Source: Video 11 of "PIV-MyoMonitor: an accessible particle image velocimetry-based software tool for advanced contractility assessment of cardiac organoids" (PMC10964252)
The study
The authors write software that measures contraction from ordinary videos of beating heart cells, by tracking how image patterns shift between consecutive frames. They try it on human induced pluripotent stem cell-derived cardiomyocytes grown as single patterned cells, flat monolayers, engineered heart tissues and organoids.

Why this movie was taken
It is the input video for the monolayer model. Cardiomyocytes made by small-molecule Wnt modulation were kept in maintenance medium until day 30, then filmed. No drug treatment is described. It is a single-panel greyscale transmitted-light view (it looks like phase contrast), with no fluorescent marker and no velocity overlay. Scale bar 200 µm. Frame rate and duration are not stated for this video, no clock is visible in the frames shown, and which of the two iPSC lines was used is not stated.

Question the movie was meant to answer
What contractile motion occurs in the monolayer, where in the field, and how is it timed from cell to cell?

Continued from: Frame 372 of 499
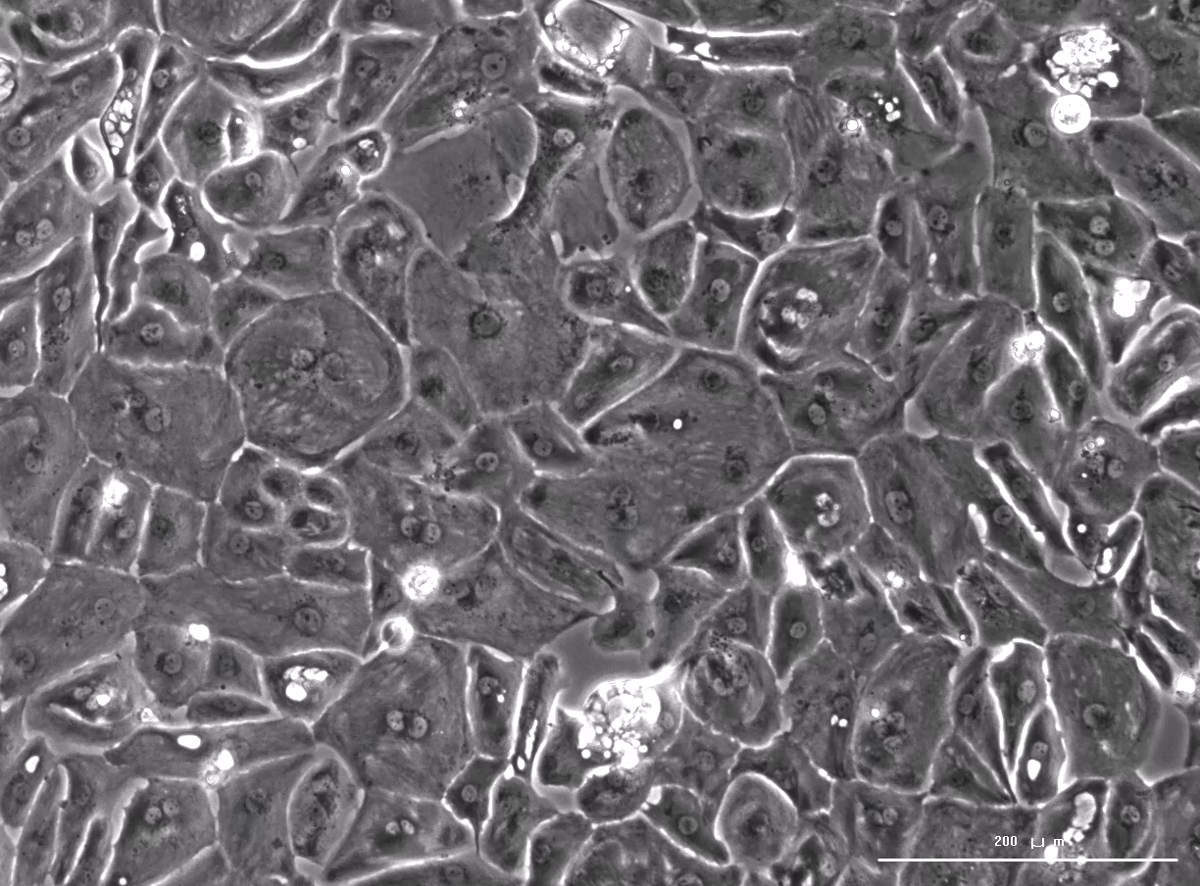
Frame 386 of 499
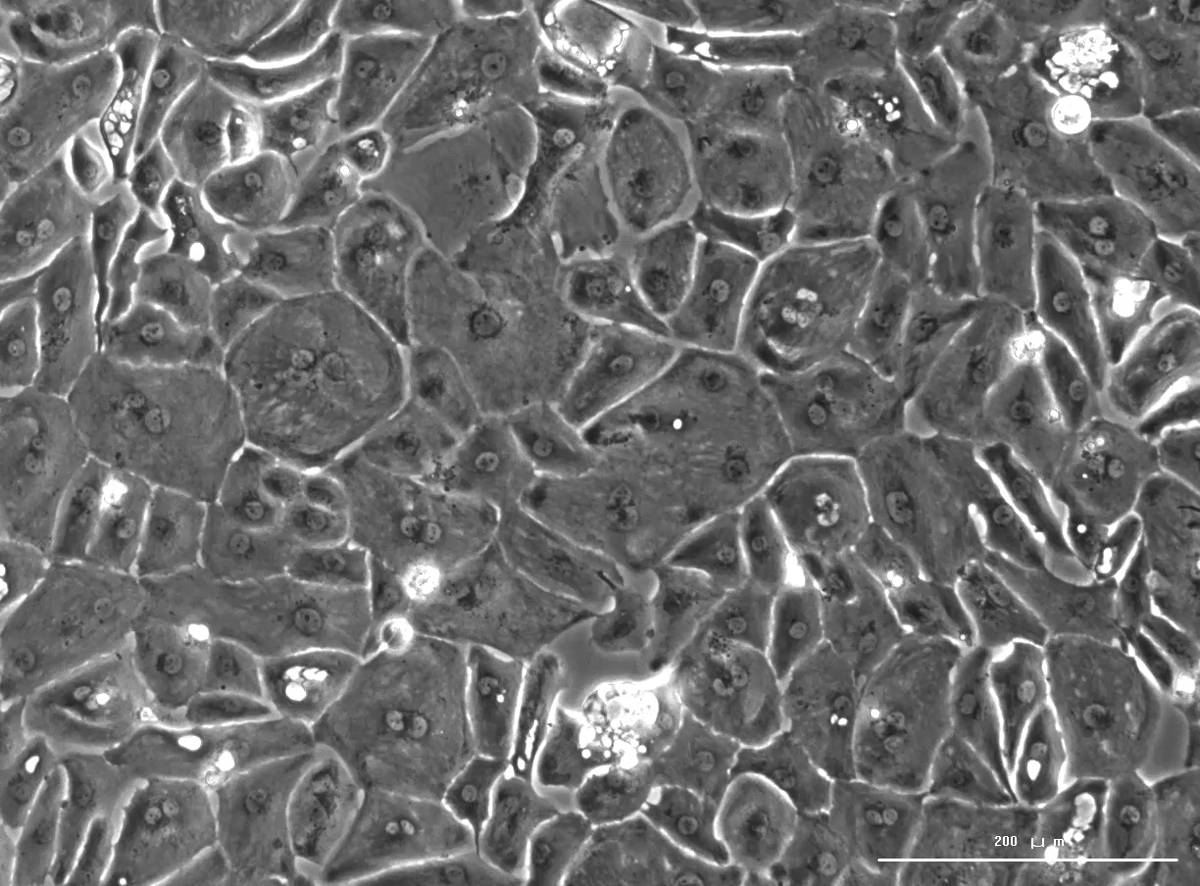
The cardiomyocytes complete relaxation from the tenth beat, and the spread cells then rest. The cell bordering the gap is among the last to let go: it is still clearly folded around its nuclei at 372, has lost most of those folds by 374, and changes little after about 377. Its dark perinuclear granules are crowded together at 372 and separate as the cytoplasm spreads, then keep their positions, as expected if myofibril recoil carries them passively.

The late release probably reflects slower calcium removal or cross-bridge detachment. Alternatively, the free edge may leave this cell with less pull from neighbours to re-stretch it, though slow cells elsewhere are fully surrounded, so the gap cannot be the general cause.

The refractile body that touches this cell twitches alone at 383 to 384, about 21 frames after onset, while the cell itself keeps its resting texture. Contact is therefore not enough to pass on the twitch. At the established rhythm, the next onset should come around frames 395 to 401.

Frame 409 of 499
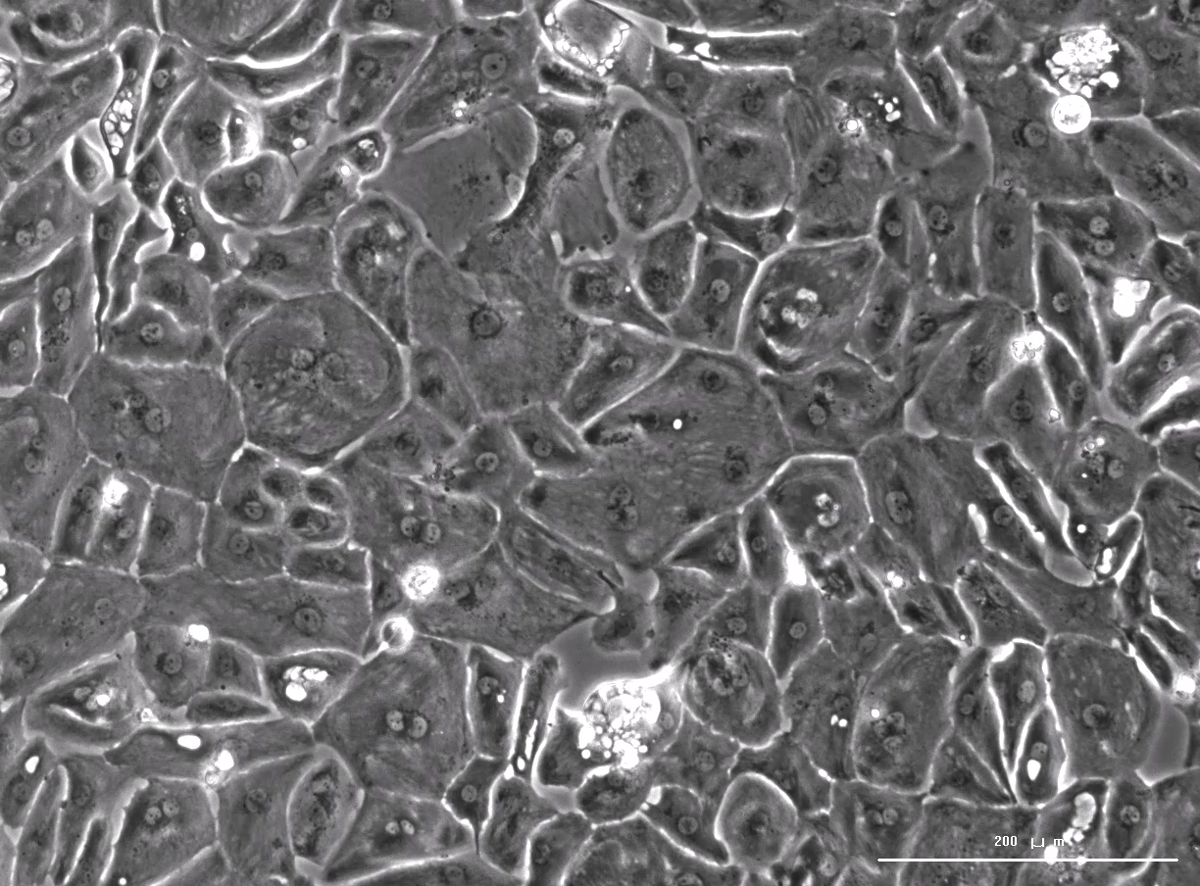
The monolayer fires its eleventh beat on schedule and is partway through relaxing. The spread cardiomyocytes rest through 397 and contract across the field by 401. At 409 the large polygonal cell on the left is nearly smooth and the multinucleate cell mostly so, but the rounded cell below it is about half folded and the cell bordering the gap still strongly folded. Ten onset-to-onset intervals average about 36 to 37 frames. Beforehand, the refractile body at the upper edge twitched alone at 391 to 393, and the sheet did not follow.

Neighbours shorten on different schedules. The spread cell beside the rounded one has reached its plateau by 401 and holds it to 405, while the rounded cell keeps deepening the folds around its nuclei; both then begin to smooth by about 406. Their shared border moves by only about 0.3 µm. If that junction carried most of the load, the cell still shortening should drag it inward. Substrate adhesions therefore probably bear much of the tension at the cell edges, although stiff junctional actin could also hold the border. This would let electrically synchronised cells shorten on different schedules without visibly stretching one another.

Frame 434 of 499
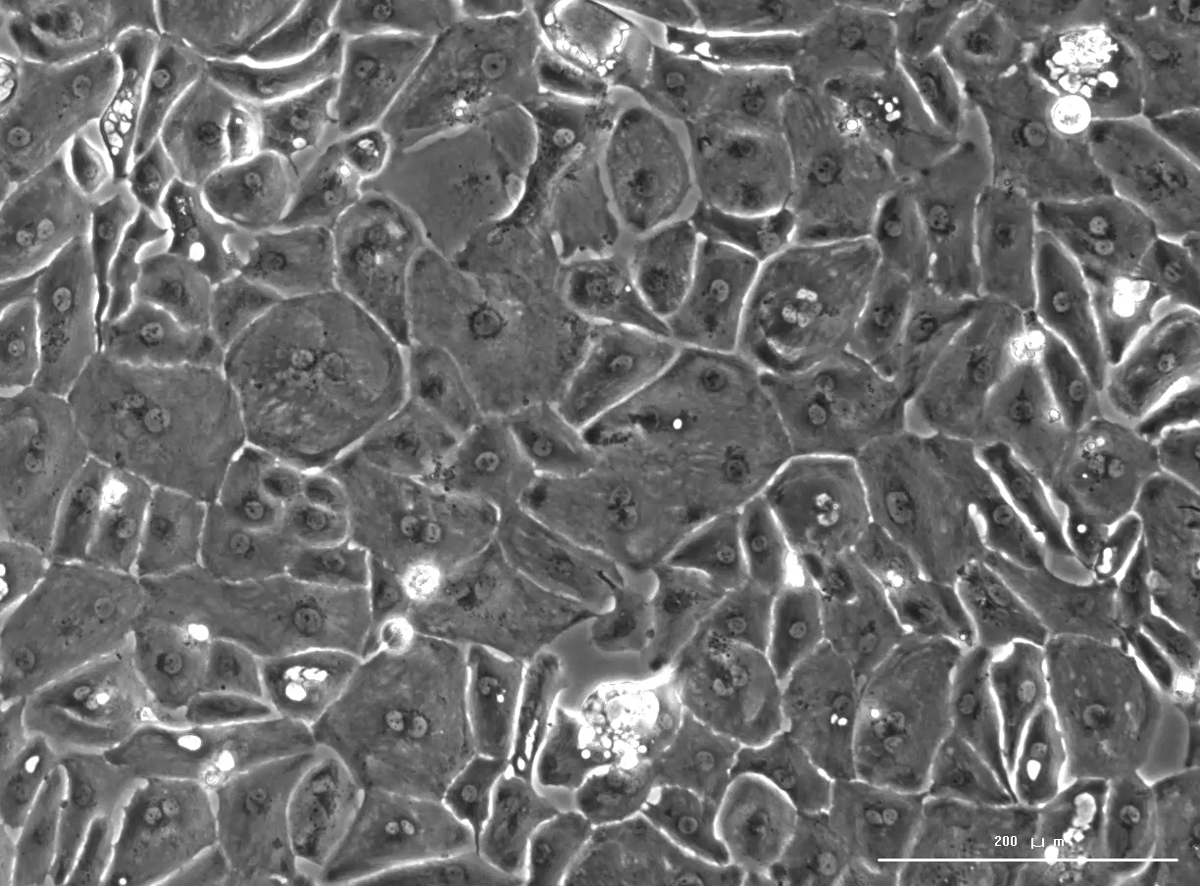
The monolayer completes relaxation from its eleventh beat, and the spread cells return to mechanical rest. The cell bordering the gap is again among the last to release: it is still tightly folded around its nuclei at 409, has lost most of those folds by 413 and changes little after 417. Repeating the late release of earlier beats makes this probably a stable trait of the cell.

As it spreads, its nuclei become distinct and a smooth, granule-poor patch at its far side broadens from a narrow crescent to a wedge. That patch probably contains few myofibrils and is squeezed passively by contracting cytoplasm. Its recoil may draw on titin, compressed microtubules and the pull of substrate adhesions; in other work, iPSC-derived heart tissue carries mainly the longer, more compliant titin isoform [PMC10284840], which could make this restoring force modest.

The refractile body beside this cell twitches alone at 417 to 418, and those at the left and upper edges at about 423 to 431, keeping their usual delays after the beat. At the established rhythm, the next onset should fall around 433 to 438, so continued rest of the spread cells at 434 does not indicate a missed beat.

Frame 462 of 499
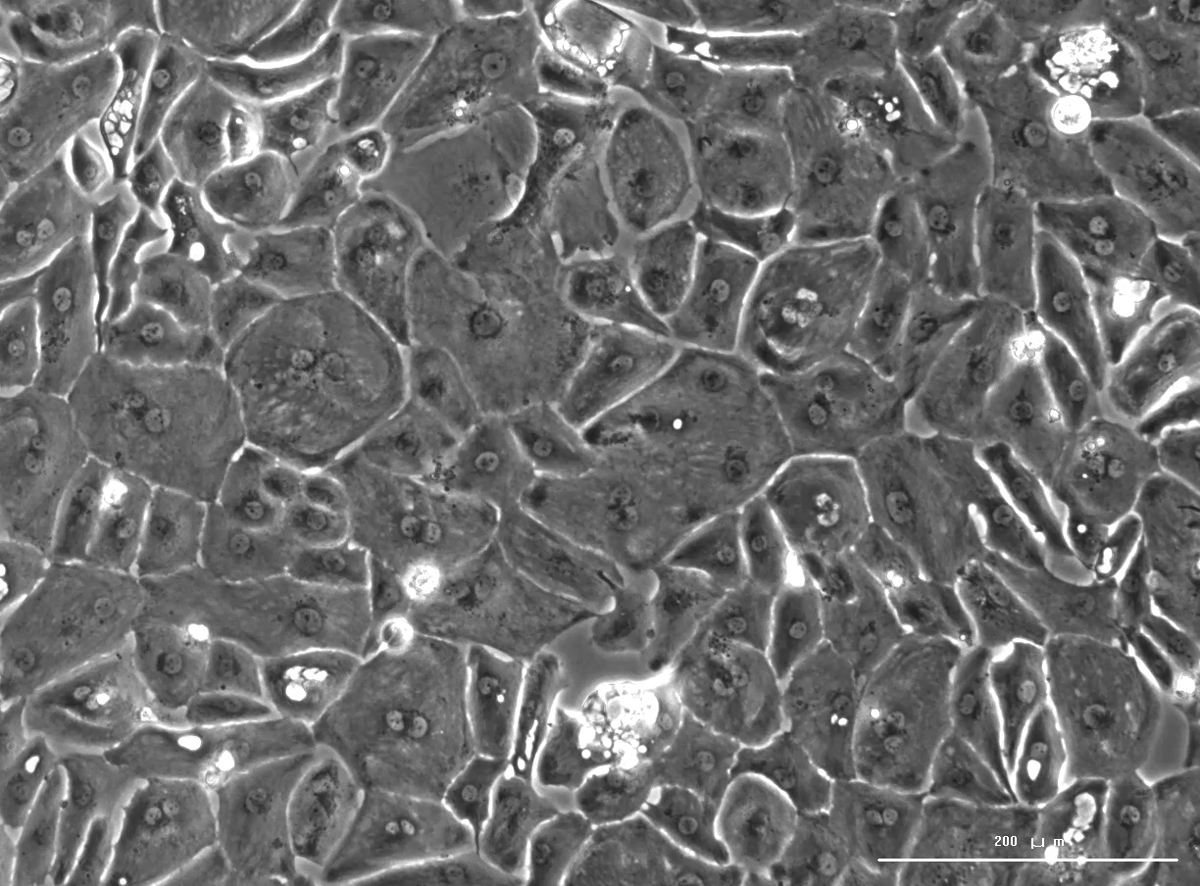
The monolayer fires its twelfth beat on schedule and recovers. The spread cardiomyocytes are at rest at 434, contracted across the field by 439, mostly smooth by 448 and quiet from about 453 to 462. Only the refractile body beside the gap stirs in that pause, twitching weakly at 456 to 459. Eleven onset-to-onset intervals now average about 37 frames and range only from 35 to 38. In other heart-cell cultures, electrical coupling averages out the irregularity of individual pacemaking cells, which may help here.

Contraction reaches right up to the broad central cell. The wedge-shaped cell on one flank bunches so strongly that its nucleus moves by nearly 4 µm, and the long cell on the opposite flank gains lengthwise streaks; both are smooth by 448. The central cell's nuclei shift by only about half a micrometre with the beat, so it is not wholly inert: it is either tugged slightly by its neighbours or contracts weakly itself. Substrate adhesions probably carry most of the tension around it.

The cell bordering the gap stays folded through 446, then releases by 448 and reopens its smooth patch, again consistent with its late schedule.

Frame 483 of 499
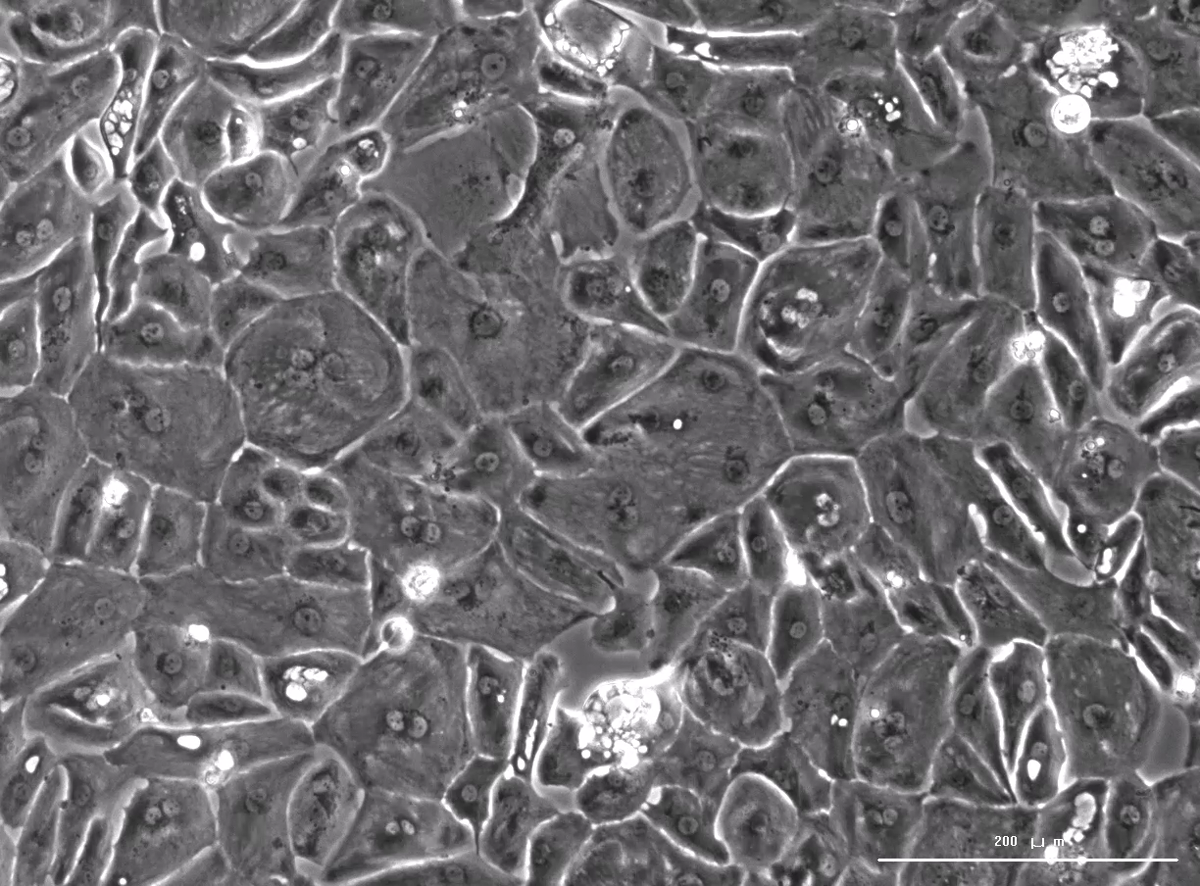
The monolayer fires its thirteenth beat on schedule and is letting go. The spread cardiomyocytes rest through 469, begin shortening by 473, are strongly contracted at 476 to 479, and most have lost the larger part of their folds by 483. Twelve onset-to-onset intervals average about 36 to 37 frames. Before the beat, the refractile bodies at the upper and left edges twitched alone at about 464 to 467.

Frame 473 catches the cells partway into the rise. The granular cell near the right edge and the cell bordering the gap are already clearly bunched, while the multinucleate cell and the rounded cell below it show only their first faint folds; both fold deeply by 476. Faster calcium release, faster myosin cycling or lower load probably lets some cells lead.

The cell bordering the gap leads in yet remains folded around its nuclei at 483, with its smooth patch still narrow. Its late finish therefore probably reflects prolonged shortening, not delayed excitation, so rise and release seem to be set separately, for example by calcium release versus calcium removal.

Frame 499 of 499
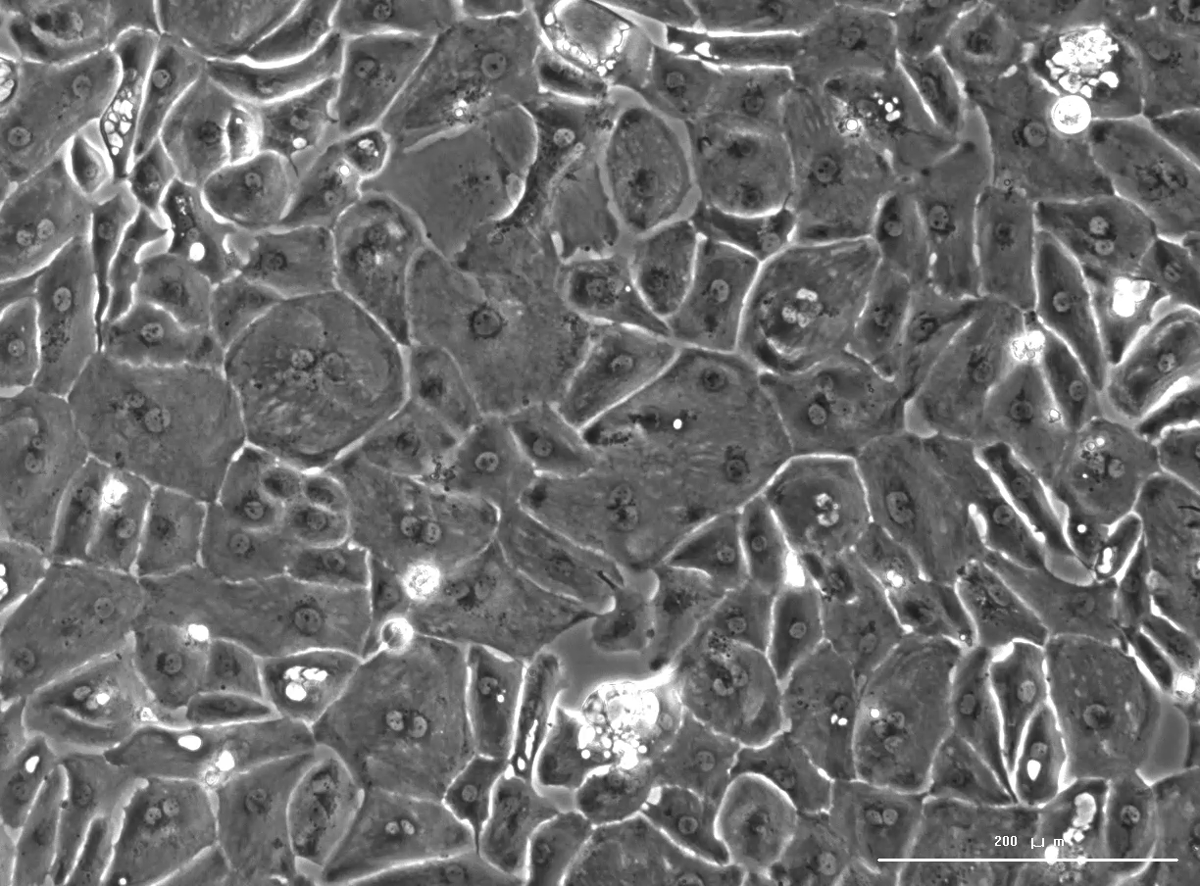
The monolayer finishes relaxing from its thirteenth beat and ends the movie at rest. The cell bordering the gap is again among the last to release: still folded around its clustered nuclei at 483, it loosens by 484 to 485 as its smooth patch widens, and changes little after about 491. This is the same late release seen in earlier beats, so its prolonged shortening is very probably a stable trait. Faint texture elsewhere also fades. In this last pause even the refractile bodies show no clear twitch by 499, although the one beside the gap would usually have moved by now. The next onset would be due around frames 506 to 510, so the final quiet of the sheet is an ordinary pause.

Across the movie, the spread cardiomyocytes share one steady rhythm but differ in how much they deform and when they release. Gap-junction coupling probably sets the common timing, while calcium handling, myofibril layout and anchorage shape each cell's response. The refractile bodies usually added a twitch of their own between beats, which never spread. The pacemaker's location and the broad central cell's identity remain unresolved.

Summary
This cardiomyocyte sheet works as an electrically paced, mechanically anchored layer. Movie onset catches the end of one contraction, followed by thirteen complete beats. Whole-field folding places their onsets at frames 32, 67, 105, 141, 178, 215, 252, 288, 325, 362, 399, 436 and 473, so intervals are 35 to 38 frames and no sheet beat is missed or added. In each beat, cytoplasm bunches around the nuclei over about three to six frames, holds in the slower cells, then lets go steeply. Most folds are gone about 10 to 12 frames after onset and the tail by about 16, leaving more than half the cycle quiet.

Gap junctions probably share the action potential, which triggers calcium release and cross-bridge cycling. Calcium removal and elastic recoil then restore the cell, while anchored edges hold borders nearly still. The cell bordering the gap lets go late in every beat. Peak folding varies by only a few percent, and frames 128, 386 and 499 show almost identical rest, so beating leaves no visible remodelling.

The pause is not silent everywhere. Several refractile, vesicle-filled bodies, beside the gap and at the field's edges, twitch alone between beats by roughly half to one micrometre, and no spread cell follows.

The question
The movie answers this partly. Contraction appears as local cytoplasmic folding in cells across the field, strongest in the multinucleate, rounded and granular cells, weaker in the large polygonal and fan-shaped cells, and barely visible in the broad central cell (compare 256 with 386). The rhythm is clear: about 37 frames per beat throughout. Cells start within a few frames of one another but peak and relax differently. The granular cell near the right edge and the cell bordering the gap lead at 473, and the latter is still folded at 372, 409 and 483. Early and late cells are intermixed with no gradient across the field, so no wave direction or pacemaker can be identified; many frames also repeat in pairs, which limits timing to about two frames. Without a stated frame rate, beats per minute are unknown, and folding reports movement, not force.

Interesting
First, the refractile bodies contract out of step with the sheet. The one beside the gap usually twitches 16 to 22 frames after each onset, and the one at the upper edge 27 to 30. Such repeated delays suggest aftercontractions from spontaneous calcium release in overloaded cells; in drug-treated rat trabeculae, extra contractions also follow driven beats at characteristic delays [PMC6062622]. A partly isolated local pacemaker is the alternative. The twitches are clear, the cause is not. Calcium and voltage imaging of these bodies, ryanodine-receptor block, and dye transfer to their neighbours would decide.

Second, cells keep their own relaxation schedules under a shared rhythm. This could reflect SERCA activity, sarcomere isoforms or load. I am fairly confident of the pattern but not the cause. Simultaneous voltage and calcium imaging, with SERCA inhibition and later staining of the same cells, would separate these.

Third, the broad central cell stays nearly still while its neighbours contract, its nuclei shifting by only about half a micrometre per beat. It could be a non-myocyte tugged by its neighbours, or a flat, firmly anchored myocyte developing tension with little shortening. Folds elsewhere curve around nuclei while borders hardly move, which fits circumferential myofibrils and strong substrate adhesion. Calcium imaging, traction-force microscopy, later troponin, alpha-actinin and vinculin staining, or laser-cutting one border and watching for recoil would test these ideas.

